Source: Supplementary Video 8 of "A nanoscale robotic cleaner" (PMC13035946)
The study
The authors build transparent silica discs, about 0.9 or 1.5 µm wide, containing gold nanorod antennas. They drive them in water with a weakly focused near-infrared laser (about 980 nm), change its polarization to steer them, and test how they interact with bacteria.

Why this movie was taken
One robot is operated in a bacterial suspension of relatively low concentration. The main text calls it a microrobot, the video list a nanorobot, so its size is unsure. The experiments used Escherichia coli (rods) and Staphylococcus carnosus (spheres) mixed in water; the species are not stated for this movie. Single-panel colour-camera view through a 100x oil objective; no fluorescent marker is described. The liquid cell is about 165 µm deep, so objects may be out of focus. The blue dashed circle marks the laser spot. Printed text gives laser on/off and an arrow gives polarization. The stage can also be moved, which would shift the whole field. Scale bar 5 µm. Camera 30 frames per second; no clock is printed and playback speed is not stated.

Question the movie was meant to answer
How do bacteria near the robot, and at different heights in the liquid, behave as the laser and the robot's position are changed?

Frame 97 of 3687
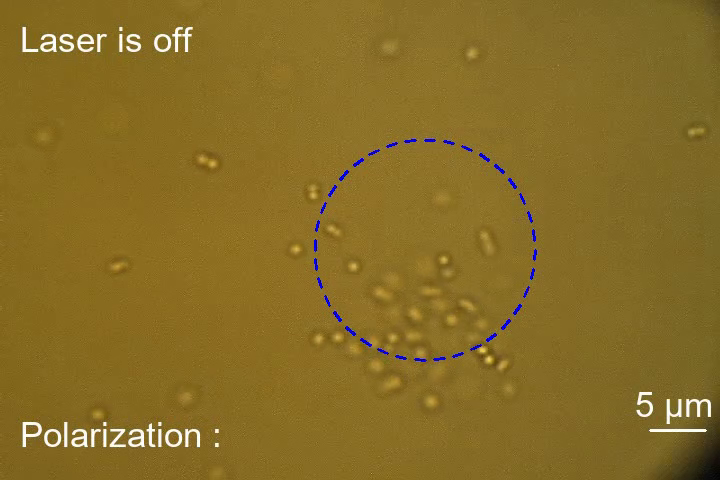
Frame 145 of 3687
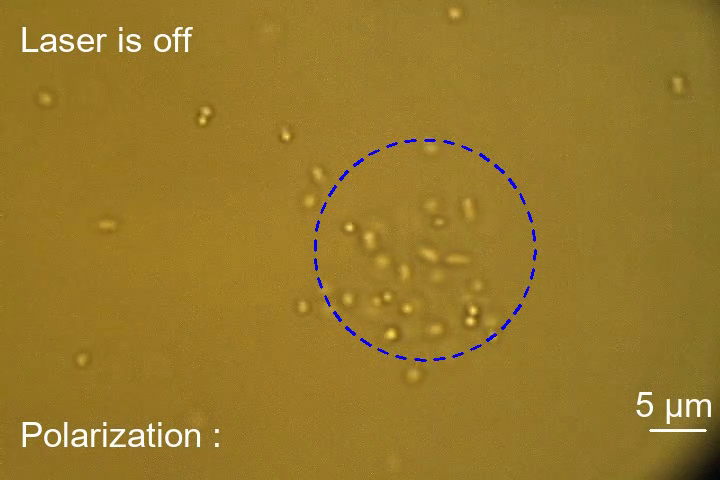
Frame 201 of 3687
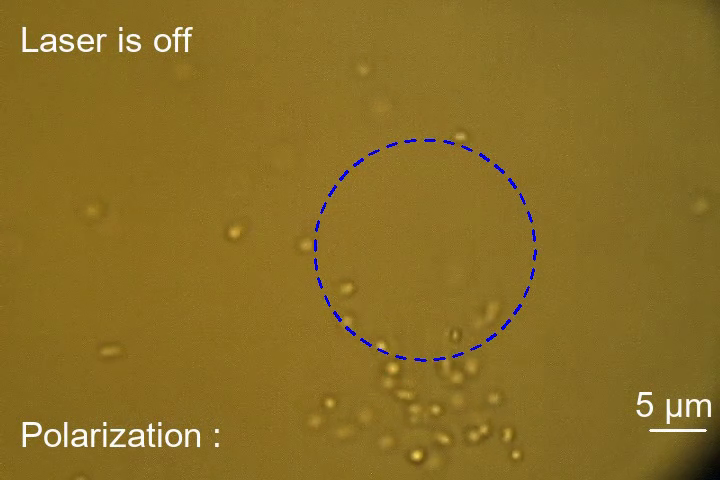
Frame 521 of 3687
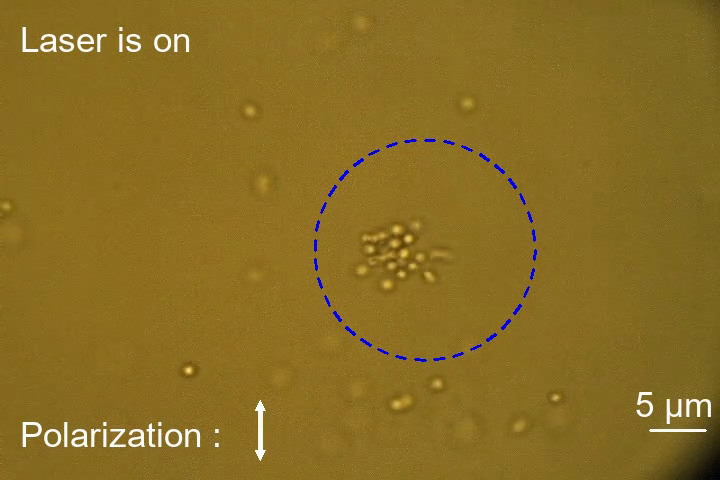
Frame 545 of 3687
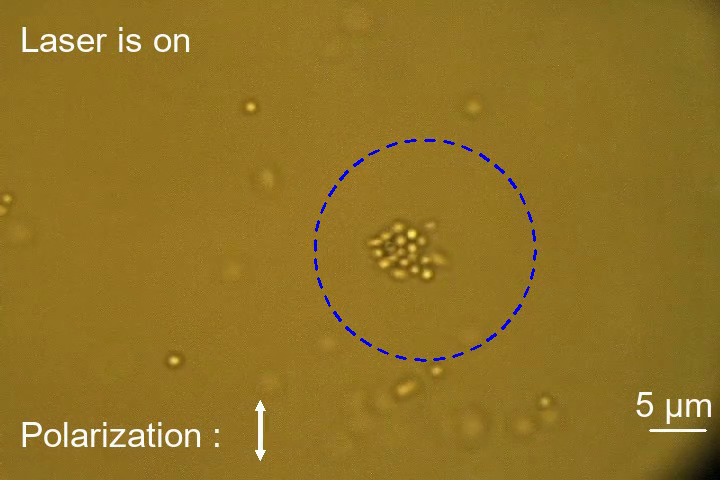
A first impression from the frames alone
The first captured cells gather around the beam centre while the robot sits at the group's edge. In frame 301 the dark dot is about 3 µm beyond the spot centre. The ten or so rods and round cells lie mostly around the centre itself, not in a shell around the dot. This is the only stretch where robot and cells can be told apart, and it suggests the lit volume may collect cells partly by itself. From general knowledge, bacteria feel optical forces at this wavelength and water absorbs some 980 nm light, so beam-only trapping or heating is possible. A robot wake that pulls cells in behind it is the main alternative.

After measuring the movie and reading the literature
Robot or beam: what pulls first bacteria in?
The first ten tracked bacteria briefly lie around the middle of the laser spot while the robot waits beyond them, but their motion points to the beam early and to the robot later, so this movie cannot say whether the light alone gathers cells.

The test that would settle this, the same beam with no robot, does not exist in the movies opened. The test that could be run, the direction of cell motion, came out split.

The first reader's picture is real. At frame 302, 8 of 10 tracked cells are nearer the spot centre than the robot, which sits about 3.8 µm from the middle of the group. Stage drift is too small to matter. The arrangement lasts about a second. The robot crossed the spot quickly and waited beyond the centre, the cells came up behind, and by frame 309 robot and cells were together. That union was two-sided: the dark dot moved back into the group, toward the centre.

With the robot still, 7 of 10 cells move more nearly toward the robot than toward the centre, and adding the centre to a fit brings nothing detectable. While the robot was crossing, 8 of 10 cells moved more nearly toward the centre. Neither count is significant. A single fixed point at (-16,-28), between the centre and the robot's resting place and closer to the latter, explains the whole stretch as well as the moving robot does. In the Video 7 file, cells head for an off-centre cluster; later in this movie the same test is inconclusive and leans to the centre. The robot's crossing is sampled only every seven frames, which weakens the early result.

I think attraction to the robot is the likelier main cause, at about 55%, with a real share for the light itself. The cause was not tested. The source paper shows this moment in Fig. 5a without discussing it and credits thermophoresis toward the robot alone; Fig. S7 computes light forces only beside the robot.

One further measurement fits the published account poorly. These cells move at 2-4 µm/s at 4-12 µm from the robot, at a playback speed that figure time stamps and diffusion suggest is near real time. Extending the paper's potential as 1/r gives about 0.02-0.1 µm/s. That estimate is mine and borrows the microrobot curve, a bulk diffusion constant and an unstated intensity. Flow feeding a heated bacterial trap is already known. A robot-free spot, with tracer beads at several heights and every frame kept, would decide.

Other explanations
1. Beam alone or beam as an important partner (gradient force, warmed water): about 25%. For: 8 of 10 early directions, later captures leaning to centre, fixed-sink fit, and my idealised estimate of a 7 kT well and 0.37 µm/s drift at 0.33 mW/µm2. Against: still-phase fits, Video 7, estimated drift about ten times too slow.
2. Beam peak displaced from the drawn circle, near the robot's resting place: about 10%. For: best fixed sink (-16,-28). Against: later mean cluster position (-16,3).
3. Wake of the moving robot: about 8%. For: fast crossing. Against: cells keep moving about 1.3 s after it stops, although its thrust while held still is unknown.
4. Stage drift, swimming or altered playback: about 2%. Against: small drift, outer cells still, clock near real time.

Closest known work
PMC13035946 (source, opened): same footage, robot-centred attraction; does not test robot against beam centre.
PMC8367256 (opened), nearest outside paper: heated plasmonic fibre gathers E. coli by far-field convection (to 34 µm/s) plus near-field thermophoresis. Same: flow may feed a heat-driven trap. Differs: fixed, much larger absorber. Left as new here: only the early/late direction split and measured capture speeds for a moving robot.
PMC8901786 (opened): heated graphene oxide assembles silica beads and traps E. coli; fixed absorber, no moving robot.
PMC5386207 and PMC8813924 (abstracts only): lateral convection into a gold-island trap; thermo-osmotic flow at heated gold.

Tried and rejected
My first reading, that cells mostly head for the robot, was narrowed after counting (7 of 10 still, 2 of 10 moving). Stage drift rejected (12); altered playback unlikely (20, 22, 23, 33). Convergence-point fits unstable between windows (21). First diffusion estimate spoiled by printed text (29), redone with masks (33). Automatic radial profile (29) may include dashed-circle artefacts, so hand tracks give the speeds (37). A check returned nothing.

